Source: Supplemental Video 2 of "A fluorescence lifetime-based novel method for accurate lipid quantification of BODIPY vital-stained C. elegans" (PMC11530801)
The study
The authors feed living worms the green dye BODIPY 493/503, which stains both lipid droplets (LDs) and lysosome-related organelles (LROs, gut granules), and use fluorescence lifetime imaging to study the dye signal in each.

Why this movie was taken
It is an example of live imaging of both organelles with one dye. The worm is a daf-22(ok693) mutant, a strain already known for enlarged LDs, stained with 8 µM BODIPY and anaesthetised with levamisole; the paper images day-1 adults. Single panel, Tau contrast display: colour gives fluorescence lifetime (green longer, blue shorter) and brightness gives intensity. The authors read green bodies as LDs and blue bodies as LROs. Each image is a maximum projection of four 0.99 µm layers through a 63× objective. The methods state one image every 3.8 s, 30 in total; the file has 39 frames, about 22 distinct, so real time per frame is unsure. No clock or scale bar is visible in the frames seen.

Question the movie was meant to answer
How do the green and blue bodies behave over time, alone and relative to one another?

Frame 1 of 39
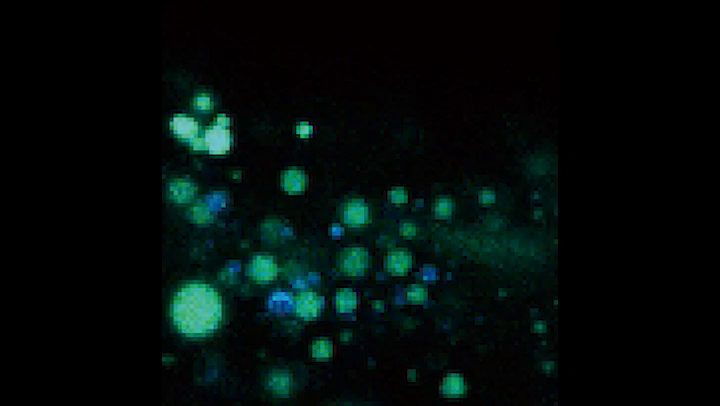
The system is lipid storage and turnover in a living worm, almost certainly in the intestine, the main fat depot: lysosome-related organelles (LROs, gut granules) occur only there and coexist with conventional degradative lysosomes (PMC6268011). A lipid droplet (LD) is a neutral-lipid core, mainly triacylglycerol, under a phospholipid monolayer; an LRO is an acidic, bilayer-bound compartment, better known for storage than for fat breakdown. DAF-22 is a peroxisomal thiolase of fatty-acid β-oxidation; losing this pathway sends more fatty acid into triacylglycerol and also inhibits LD hydrolysis, so LDs swell (PMC4978895). BODIPY enters both organelles, but LROs also autofluoresce under BODIPY imaging conditions (PMC3004847), so their short lifetime may not come from dye alone. The movie can show whether the two move, touch or fuse.

At the start the mutant is fat-laden: round, long-lifetime LDs outnumber LROs and vary widely in size, including one about twice as wide as most others, as expected for daf-22. The short-lifetime LROs are mostly smaller and dimmer, and several lie against LDs. The largest abuts an LD of similar size, and its signal is concentrated in a cap on one side, so its contents may be uneven, or two LROs may overlap. Neighbours could also sit at different depths in the projection, so contact is not yet shown.

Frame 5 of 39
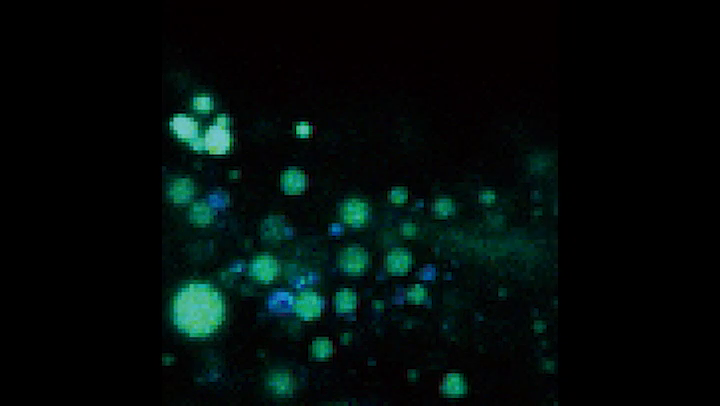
The fat store holds steady over this interval while the LROs beside it look slightly more restless. The view repeats until a single new image, so this is one imaging step, likely a few seconds. No LD visibly grows, shrinks or fuses. Lipolysis normally changes LD size over minutes to hours, and LDs of peroxisomal mutants are unusually resistant to hydrolysis (PMC4978895), so stable LDs are expected here.

The largest LD and a medium LD near it shift slightly the same way, with the small LRO between them, while LDs farther off barely move or drift the other way. Such shared movement suggests gentle deformation of the tissue, perhaps residual muscle activity under levamisole, rather than motor-driven transport of single organelles.

The two small LROs above the large LRO–LD pair change in fine texture but stay two separate peaks with the same dip between them, so they have not merged. The large LRO stays beside its LD and keeps its bright cap, which is about one and a half times as bright as its lower half, as before.

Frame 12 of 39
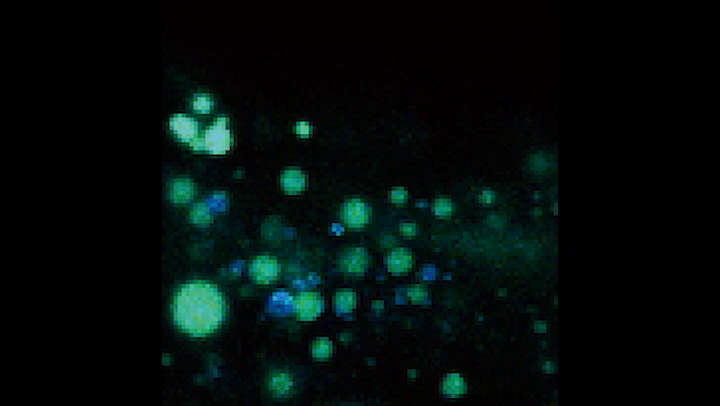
The LRO population keeps jostling locally while the fat store stays put, over two imaging steps. The two small LROs beside the large LRO–LD pair remain two peaks throughout, with no lasting change in the dip between them, so there is no sign of fusion.

The large LRO remains against its LD and its signal stays concentrated in a cap on the same upper side, now leaning slightly toward the LD. A cap that survives several scans is unlikely to be photon noise, and its steady position argues against free tumbling; separate domains inside the LRO, or a second LRO at another depth, fit better. The LD keeps its size and long lifetime, so nothing shows lipid passing between them.

Several other LROs also keep their LD neighbours. This persistence hints at tethering or crowding, but two organelles held in stiff cytoplasm would look the same. A small, dim long-lifetime body near the upper LDs shifts nearly half its width while larger LDs barely move, and it also fades by about a third. It has probably slipped partly out of the imaged depth, so small bodies seem to have some independent mobility.

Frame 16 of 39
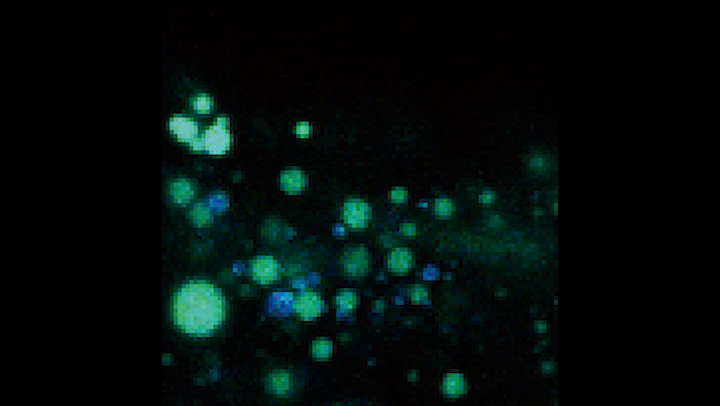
The LROs keep making small, local adjustments around a stable fat store, over a single imaging step. The small LRO beside the medium LD near the centre shifts slightly the same way as that LD and dims, but stays next to it. Many LDs and LROs across the middle of the field drift the same way by a similar small amount, while the uppermost and lowermost LDs hardly move. This again fits gentle tissue deformation better than motor-driven transport of each organelle.

Some LROs change more individually. One under a medium LD stands out more clearly from it, and a dim one near another LD becomes more compact, probably through small shifts in position or depth. The large LRO still abuts its LD and its bright cap stays on the same side, with a grainier texture that photon noise can explain. No LD loses size or long lifetime beside an LRO, so lipid transfer remains unshown.

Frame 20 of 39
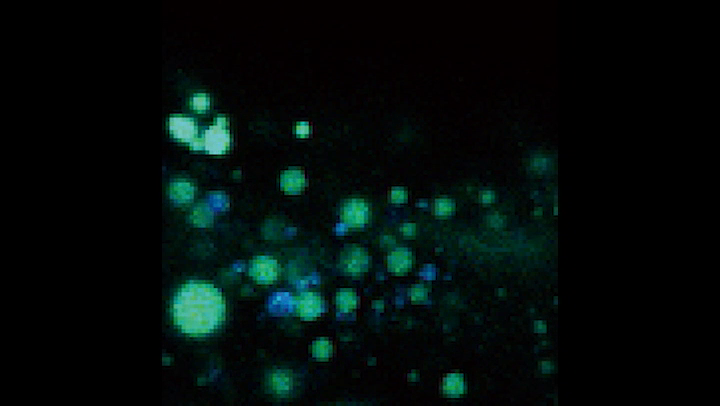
The LROs move slightly relative to their LD neighbours while the fat store stays stable; the view repeats until one new image, so this is again a single imaging step. The small LRO beside the medium LD near the centre moves in against it as the LD shifts very slightly the other way, narrowing the gap between them. Shared tissue drift alone would not bring them together, so this LRO probably has some freedom of its own, through thermal jostling, cytoplasmic flow or a brief motor pull. One small step cannot separate these, or tell docking from overlap in depth.

The dip between the two small LROs above the large LRO–LD pair becomes shallower, so they look more continuous, but two peaks remain: a slight approach or overlap in depth, not fusion. The large LRO still abuts its LD and keeps its cap, still about a third brighter than its lower half. Meanwhile a faint long-lifetime body beyond the uppermost LDs begins to show and a small one between LDs right of centre brightens, which suggests that the tissue is shifting slowly in depth. The LDs keep their size and long lifetime, even beside LROs, giving no sign of lipid transfer.

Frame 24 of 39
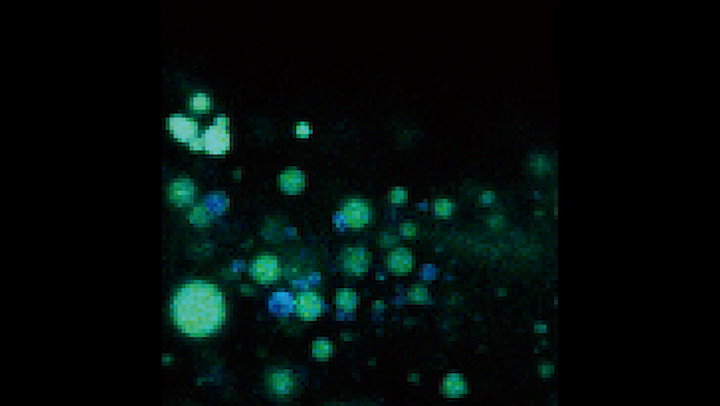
The LROs stay mobile at the surface of a static fat store, over what is again a single imaging step. The small LRO beside the medium LD near the centre shifts partway around that LD's edge, from below it to its flank, by about a fifth of the LD's width, while the LD barely moves. It now looks broader and overlaps the LD's rim. Tissue drift would carry both together, so this strengthens the case for independent LRO movement. Moving while staying adjacent would suit a loose tether or confinement in crowded cytoplasm, but part of the LRO may simply have risen into the imaged depth.

By contrast, the LRO–LD pair near the upper edge of the fat-rich region shifts slightly as a unit, as expected if both are carried by the same cytoplasm. The large LRO looks a little more evenly filled but keeps its brighter upper side, so uneven contents and two overlapping LROs both remain possible, and it still abuts its LD. The LDs keep their size and long lifetime, so lipid transfer remains unshown.

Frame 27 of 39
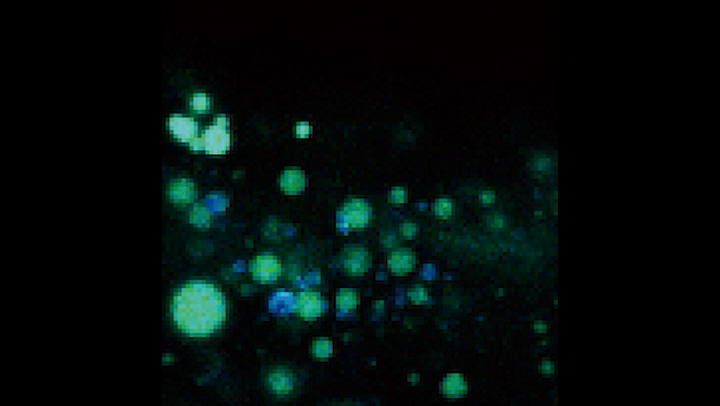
The LROs keep making small, reversible moves beside a stable fat store, over a single imaging step. The small LRO by the medium LD near the centre slips partway back from the flank toward the underside, still overlapping the LD's rim at about the same distance from its centre, while the LD itself barely moves. A reversal this soon fits confined jostling, perhaps on a loose tether, better than sustained motor transport around the LD. The intermediate lifetime where they overlap need not mean shared lipid, because the projection adds photons from both organelles in the same pixels. The LRO also looks stretched along the rim; the four layers are scanned in turn, so movement between layers could draw it out.

The large LRO still abuts its LD and keeps its upper cap, so its uneven interior is a lasting feature. The two small LROs above it remain two peaks, further evidence against fusion. No LD clearly changes size or loses its long lifetime.

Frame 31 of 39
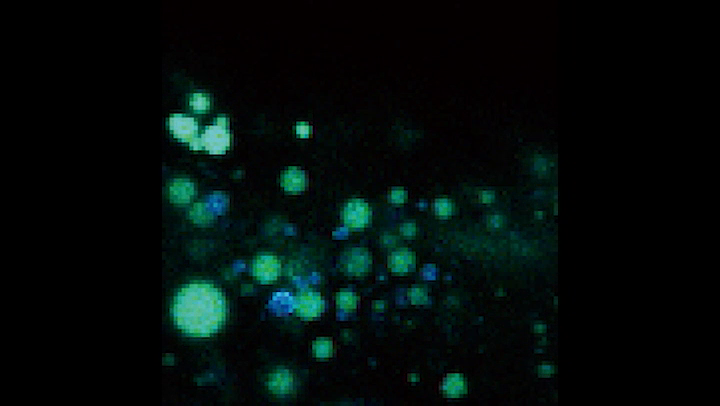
The small LRO beside the medium LD near the centre now backs out from the LD's outline, in one imaging step. It moves outward by a little over a quarter of the LD's width, its largest step so far, while the LD barely moves. The LRO comes to lie at the LD's lower edge, so its overlap with the LD was reversible, not fusion or engulfment. The LD is left round, with long lifetime up to its rim, which supports reading the earlier intermediate lifetime as overlap in the projection, not shared lipid. Having approached, moved around the edge and withdrawn, the LRO fits confined jostling with at most a loose tether; a brief motor pull remains possible. Its elongated shape could be real stretching or movement during the scan.

Other LROs keep their partners: the large one still abuts its LD with its upper cap, and the two small LROs above it are more clearly separate. No LD clearly changes size.

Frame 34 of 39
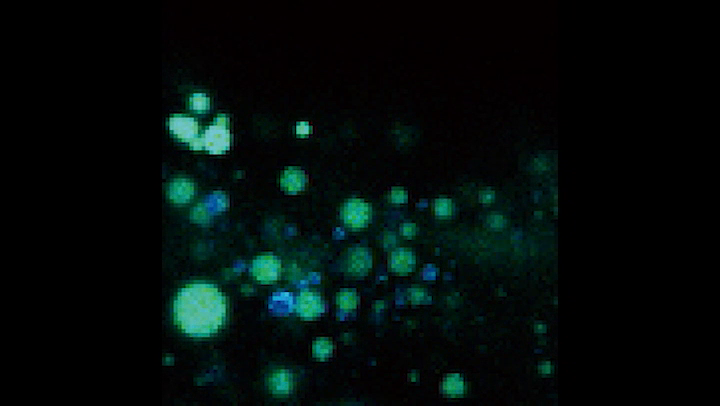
The small LRO near the centre stays just off its LD, now compact rather than elongated, over one imaging step. Its stretched shape did not last, so movement during the scan or brief deformation explains it better than a stable tubular form. The LRO has edged slightly farther out while the LD stays almost still. It is also dimmer than in any earlier image while the large LRO holds its signal, so it is probably slipping partly out of the imaged depth as well as sideways. It has not yet returned, as a short tether might make it do, but one step cannot rule out a longer or looser link.

In the upper LRO–LD pair, the side of the LRO away from its LD is brighter and longer in lifetime, with short lifetime retained on the facing side. That is the wrong side for lipid arriving directly from this LD; another body in the projection or uneven contents is more likely, though photon noise could contribute. The large LRO keeps its upper cap against its LD. The LDs keep their size and long lifetime, with no sign of net lipid loss.

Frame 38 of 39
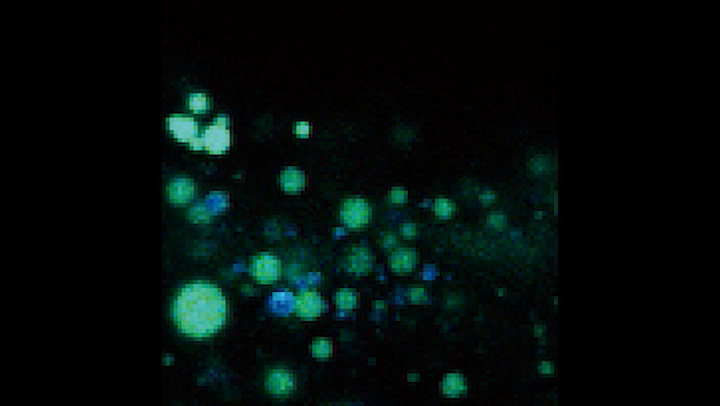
The fat store ends as it began, with round, long-lifetime LDs, while the LROs make only small local moves over one imaging step. The small LRO near the centre stops edging away and stays just outside the rim. It is now about as far from the LD's centre as at the start, but farther round toward the underside, and it remains dim. This fits confined jostling, with or without a loose tether, better than sustained transport away.

In the upper pair, the longer-lifetime flank of the LRO persists, still on the side away from its LD, so it is less likely to be noise; an overlapping body or uneven contents remain possible, and lipid uptake is not shown. Below another medium LD, an LRO overlaps the rim less, leaving the LD's outline cleaner.

The large LRO keeps its cap and its LD neighbour. Two medium LDs right of centre have drifted together by about a sixth of their width since the start, and one has faded while other LDs brightened, as a slow tilt or depth shift of the tissue would cause. Across the movie, LROs and LDs stay close with limited, reversible movement; neither tethering nor lipid exchange is shown, and slower exchange could escape so short a recording.

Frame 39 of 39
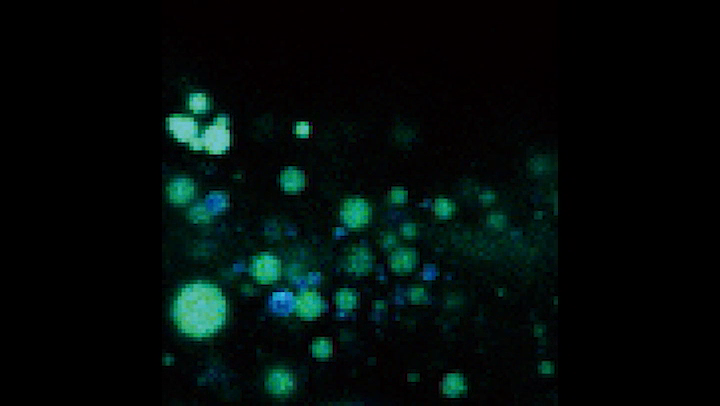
The LDs and LROs show no visible change in this last interval: every body keeps its place, size and lifetime pattern, down to the cap in the large LRO and the small LRO just outside its LD's rim near the centre. Even the fine graininess inside the organelles matches, which separate scans of living tissue would not reproduce, so this is almost certainly the previous image repeated. It therefore says nothing new about movement, and the stillness should not be read as the LROs settling or docking.

The movie's evidence stands as before: the daf-22 fat store stays stable while neighbouring LROs jostle locally and reversibly. Testing for tethering or lipid transfer would need longer recording, and single optical sections to separate true contact from overlap in depth.

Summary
In this daf-22 mutant, almost certainly in the intestine (gut granules occur only there, PMC6268011), neutral lipid is held in LDs while nearby LROs form a separate acidic compartment. BODIPY enters both, and signal lifetime separates them, though LRO autofluorescence (PMC3004847) may add to the short-lifetime signal. The file holds only 11 distinct images, each shown for three or four frames, with three blends between neighbours. If they are consecutive at 3.8 s per image they cover roughly 40 s; true timing is uncertain.

From frame 1 to 39 the large LDs keep their size, round shape and long lifetime, drifting by at most about a sixth of their width. Some LDs fade while others brighten or come into view, so the tissue also shifts slowly in depth. LROs jostle more. The small LRO near the centre approaches its LD (frames 16–20), overlaps its flank (24), slips partway back (27), withdraws (31–34) and stays just outside the rim, dimmer (34–39). The large LRO stays beside its LD throughout, with a bright cap on the same side in every image. Two small LROs above it look most continuous in frames 20–24 but remain two peaks. Frame 39 repeats frame 38.

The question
The movie answers partly. Alone, LDs are nearly static, with drift partly shared between neighbours, which suggests tissue deformation. LROs make small, reversible moves, and none travels far; the largest single step seen for the small central LRO is a little over a quarter of its LD's width. Relative to one another, many LRO–LD neighbours persist (compare frames 1, 16, 34 and 39), but one LRO moves independently of its LD (20, 24, 31, 34). That shows the pair is not rigidly fixed, though it does not exclude a loose tether. No fusion, engulfment or lipid transfer is seen. Stable LD size is expected anyway, because LDs of peroxisomal mutants resist hydrolysis (PMC4978895). The four-layer projection cannot separate contact from overlap in depth, and the recording is too short to exclude slow exchange.

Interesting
1. The brightest LDs form a lobed cluster that stays joined without rounding into one body (frames 1–39). In the paper's other movie, two touching LDs round into one within a step or two, so fusion at this sampling would be visible. Surface coats may resist coalescence here, or LDs at different depths may overlap. Confidence is low; thin optical sections with an LD-coat marker would test it.

2. The large LRO has an uneven interior in every image, its upper part about 1.3 to 1.5 times as bright as its lower part, while similar-sized LDs show no such lasting bias. It could contain separate domains, or be two LROs. The unevenness is convincing, its cause is not; an LRO membrane marker, with longer photon collection, would help.

3. One medium LD below the centre has short-lifetime signal along its lower edge, faint at first and clearer from frame 16 to 39. A lasting LRO–LD contact could be a site of lipid handling, but crowding could give the same picture. Confidence is low to moderate. Comparing contact duration with simulated random placement, in fed and fasted worms and with wild-type LDs, which respond to fasting, would test this.

